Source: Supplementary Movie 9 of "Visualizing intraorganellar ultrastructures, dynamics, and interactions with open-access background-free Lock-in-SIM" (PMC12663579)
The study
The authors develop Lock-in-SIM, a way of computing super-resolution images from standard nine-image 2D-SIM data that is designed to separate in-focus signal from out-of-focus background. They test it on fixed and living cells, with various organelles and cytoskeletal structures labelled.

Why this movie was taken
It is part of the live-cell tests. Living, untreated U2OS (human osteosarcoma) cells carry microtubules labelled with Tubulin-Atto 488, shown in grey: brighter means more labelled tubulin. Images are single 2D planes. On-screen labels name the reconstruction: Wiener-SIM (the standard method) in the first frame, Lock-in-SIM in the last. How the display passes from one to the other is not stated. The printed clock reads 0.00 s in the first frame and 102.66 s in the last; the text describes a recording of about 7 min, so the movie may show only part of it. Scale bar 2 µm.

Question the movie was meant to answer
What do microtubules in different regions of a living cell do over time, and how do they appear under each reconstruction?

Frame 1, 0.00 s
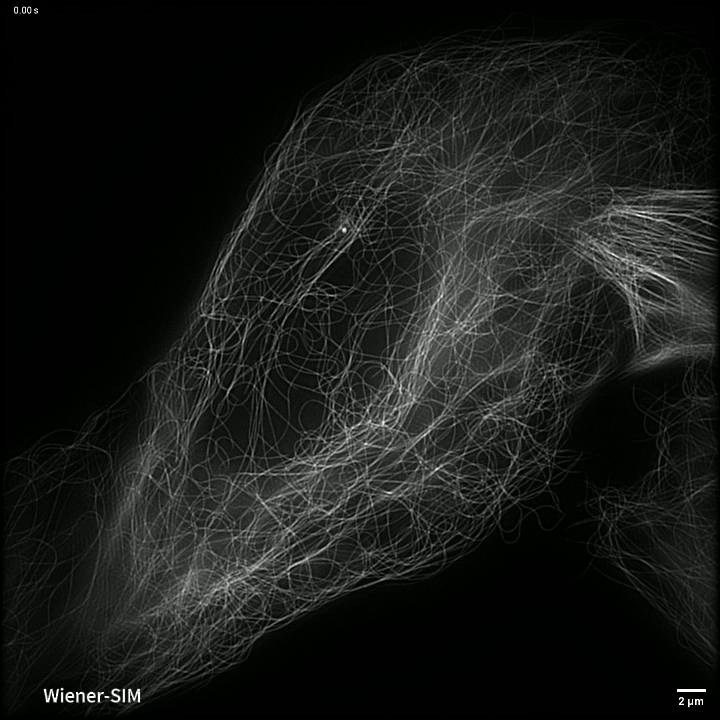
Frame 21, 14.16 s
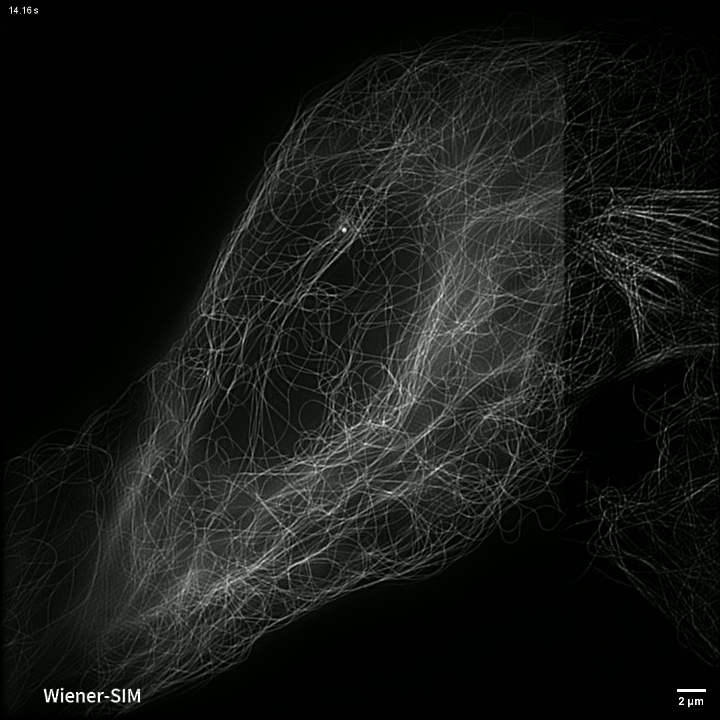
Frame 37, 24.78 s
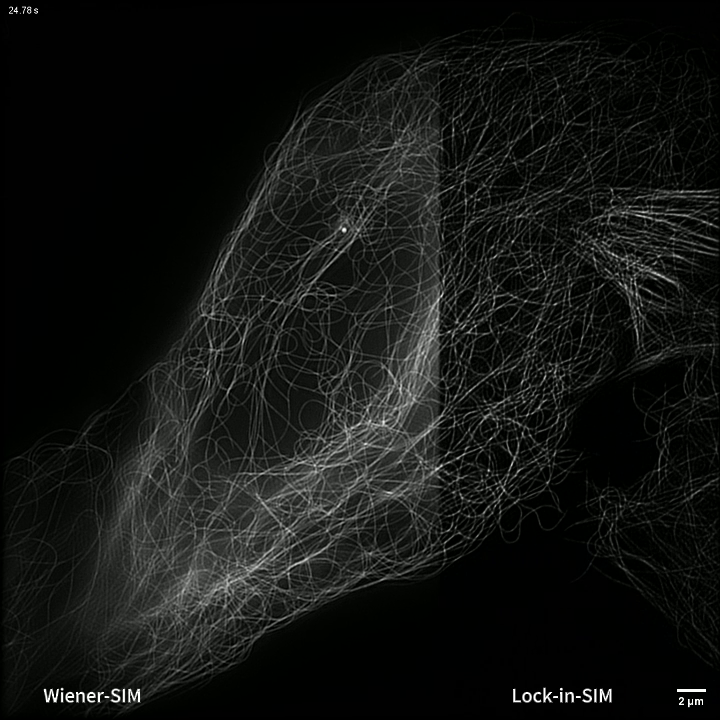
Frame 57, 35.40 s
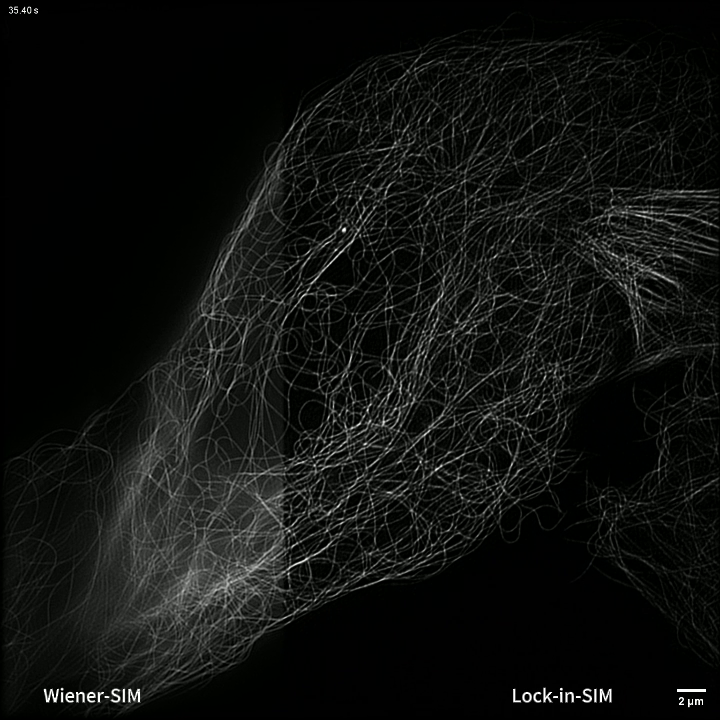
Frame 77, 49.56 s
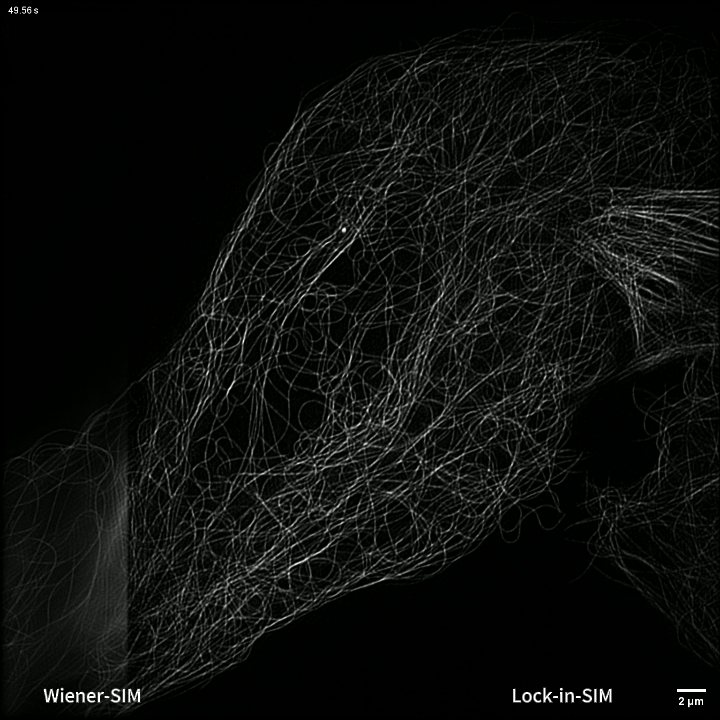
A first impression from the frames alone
Exposed microtubule ends neither grow nor shrink visibly for over 100 s in untreated cells. The hooked and protruding microtubules beside the gap keep their shape and reach to within a few tenths of a micrometre. No stretch of about 1 µm appears or vanishes on bare background over the last half-minute. Plus ends in interphase cells usually grow at about 10 µm/min with frequent shrinkage, so about 100 s should give many micrometre-scale changes. The ends may be paused at the cortex, may belong to a long-lived subset, may leave the focal plane, or may be stabilised by the tubulin label. If the probe is taxane-like, the calm network is a labelled-cell state rather than native behaviour, which would matter for anyone using this dataset to study dynamics.

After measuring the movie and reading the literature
Nine microtubule ends stay nearly still
In one live-cell movie, all nine isolated microtubule ends that could be measured changed length by about 0.2 micrometre or less in 71 seconds; a drug-based dye may be holding them still, but this was not tested.

No test of the cause exists: there is no unlabelled cell, no plus-end marker and no second live microtubule movie. What is seen is narrower than the first reader's claim.

Microtubule plus ends in dividing human cells usually grow by several micrometres a minute and often collapse (established knowledge). In this field, 9 of 9 isolated ends facing the gap changed by -0.21 to +0.19 µm between 32 and 103 s, with slopes below 0.2 µm/min. No stretch of 0.3 µm or more appeared or vanished on bare background between 60-71 and 96-103 s. Painted growth at 0.5-1 µm/min was recovered and 8 of 8 painted segments were found; shrinkage and growth at normal speed were not painted. The first 32 s were judged by eye only. Drift and bleaching are slight.

The ends are not frozen. A cruder tip-finder gave changes up to 0.67 µm on dim ends, which I attribute to speckle, but both methods show one end shortening and one lengthening by about 0.2 µm, and another looks about 0.25 µm longer.

The likeliest cause is the label. Supplementary Fig. 24 shows this same cell, calls it tubulin-SiR-labelled and gives 3.18 s spacing, while the movie clock gives 3.54 s and the Methods describe Tubulin-Atto 488. SiR-tubulin is a docetaxel dye (established knowledge), and a sister probe of Tubulin-Atto 488 has a docetaxel scaffold. That the Atto probe shares it is inferred. Paclitaxel damps microtubule dynamics in cells.

Several results speak against this reading. In that study at least 30% of microtubules stayed dynamic under drug. Another taxane dye allowed growth and shrinkage over 4 min. Fig. 4c here, with the 488 label, marks growth and contraction, the latter about 0.6 µm/min by eye. Optical flow found little motion anywhere, so a generally quiet or unhealthy cell is possible, although tubules are reported to meet and part in it.

Odds: taxane label 65%, selected paused or long-lived ends 15%, poor health or cold 12%, loss of focus 5%, display or clock 3%. The nearest paper opened, PMC6804920, introduced the probe family without measuring ends in the passages read. What is new is a count of nine ends in one field; that taxane dyes may stabilise what they stain is a familiar caution. Anyone using this recording to study turnover should first settle the dye.

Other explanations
1. Chosen long-lived or paused ends at cell edges (about 15%). For: the nine ends are a hand-picked subset of one field. Against: 0 gains or losses of 0.3 µm or more on bare background. Dynamic ends in the mesh are invisible to this test.
2. Cold, light damage or poor health (about 12%). For: optical flow found very little movement anywhere (median 0.018 µm over 39 s), so the whole cell may be quiet; stage temperature was not found in passages read. Against: flow probably underestimates small local motion; Supplementary Fig. 24 reports two tubules meeting and parting in this cell; ER remodels in Movie 10, a different cell and label.
3. Ends leaving the focal plane (about 5%). For: ends taper and the method removes out-of-focus signal. Against: shrinkage would still show as shortening, and none exceeded about 0.2 µm; but painted shrinkage was not run as a control.
4. Repeated images, smoothing or a wrong clock (about 3%). There are 30 distinct images. The clock disagrees with Supplementary Fig. 24 by about 10% (3.54 against 3.18 s), too little to matter.

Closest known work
Nearest: PMC6804920 (opened). Same: the probe family, U2OS cells, live SIM. Differs: passages read do not measure ends or discuss stabilisation. What is left as new is only a measurement of nine ends in one field.
PMC4015978 (opened): paclitaxel suppresses microtubule dynamics in cells; drug, not dye. The assignment of table columns and cell doses was not fully visible in the passages.
PMC8609524 (opened): taxane dye with growth and shrinkage still seen over 4 min; the counterexample.
PMC12701065 (opened; abstract): cabazitaxel-SiR probe; says ligand dyes often cause side effects.
PMC10635970 (opened): review; taxanes as recognition groups, Tubulin-ATTO 488 in live cells.
PMC7493900 (not opened; abstract): photoswitchable paclitaxel analogues control microtubule dynamics.

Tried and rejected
Threshold tip-finder: net changes up to +0.67 µm and jumps to 1.7 µm on dim ends; replaced by effective length with painted controls, and its disagreements are listed above. Optical flow: recovers a uniform 3 px shift but not tested on small local motion; its low values go against my earlier wording that the network keeps moving, which I withdraw. Figure pixels were not available to the script, so the Supplementary Fig. 24 match and Fig. 4c speed are by eye. No search found a paper measuring ends under Tubulin-Atto 488.

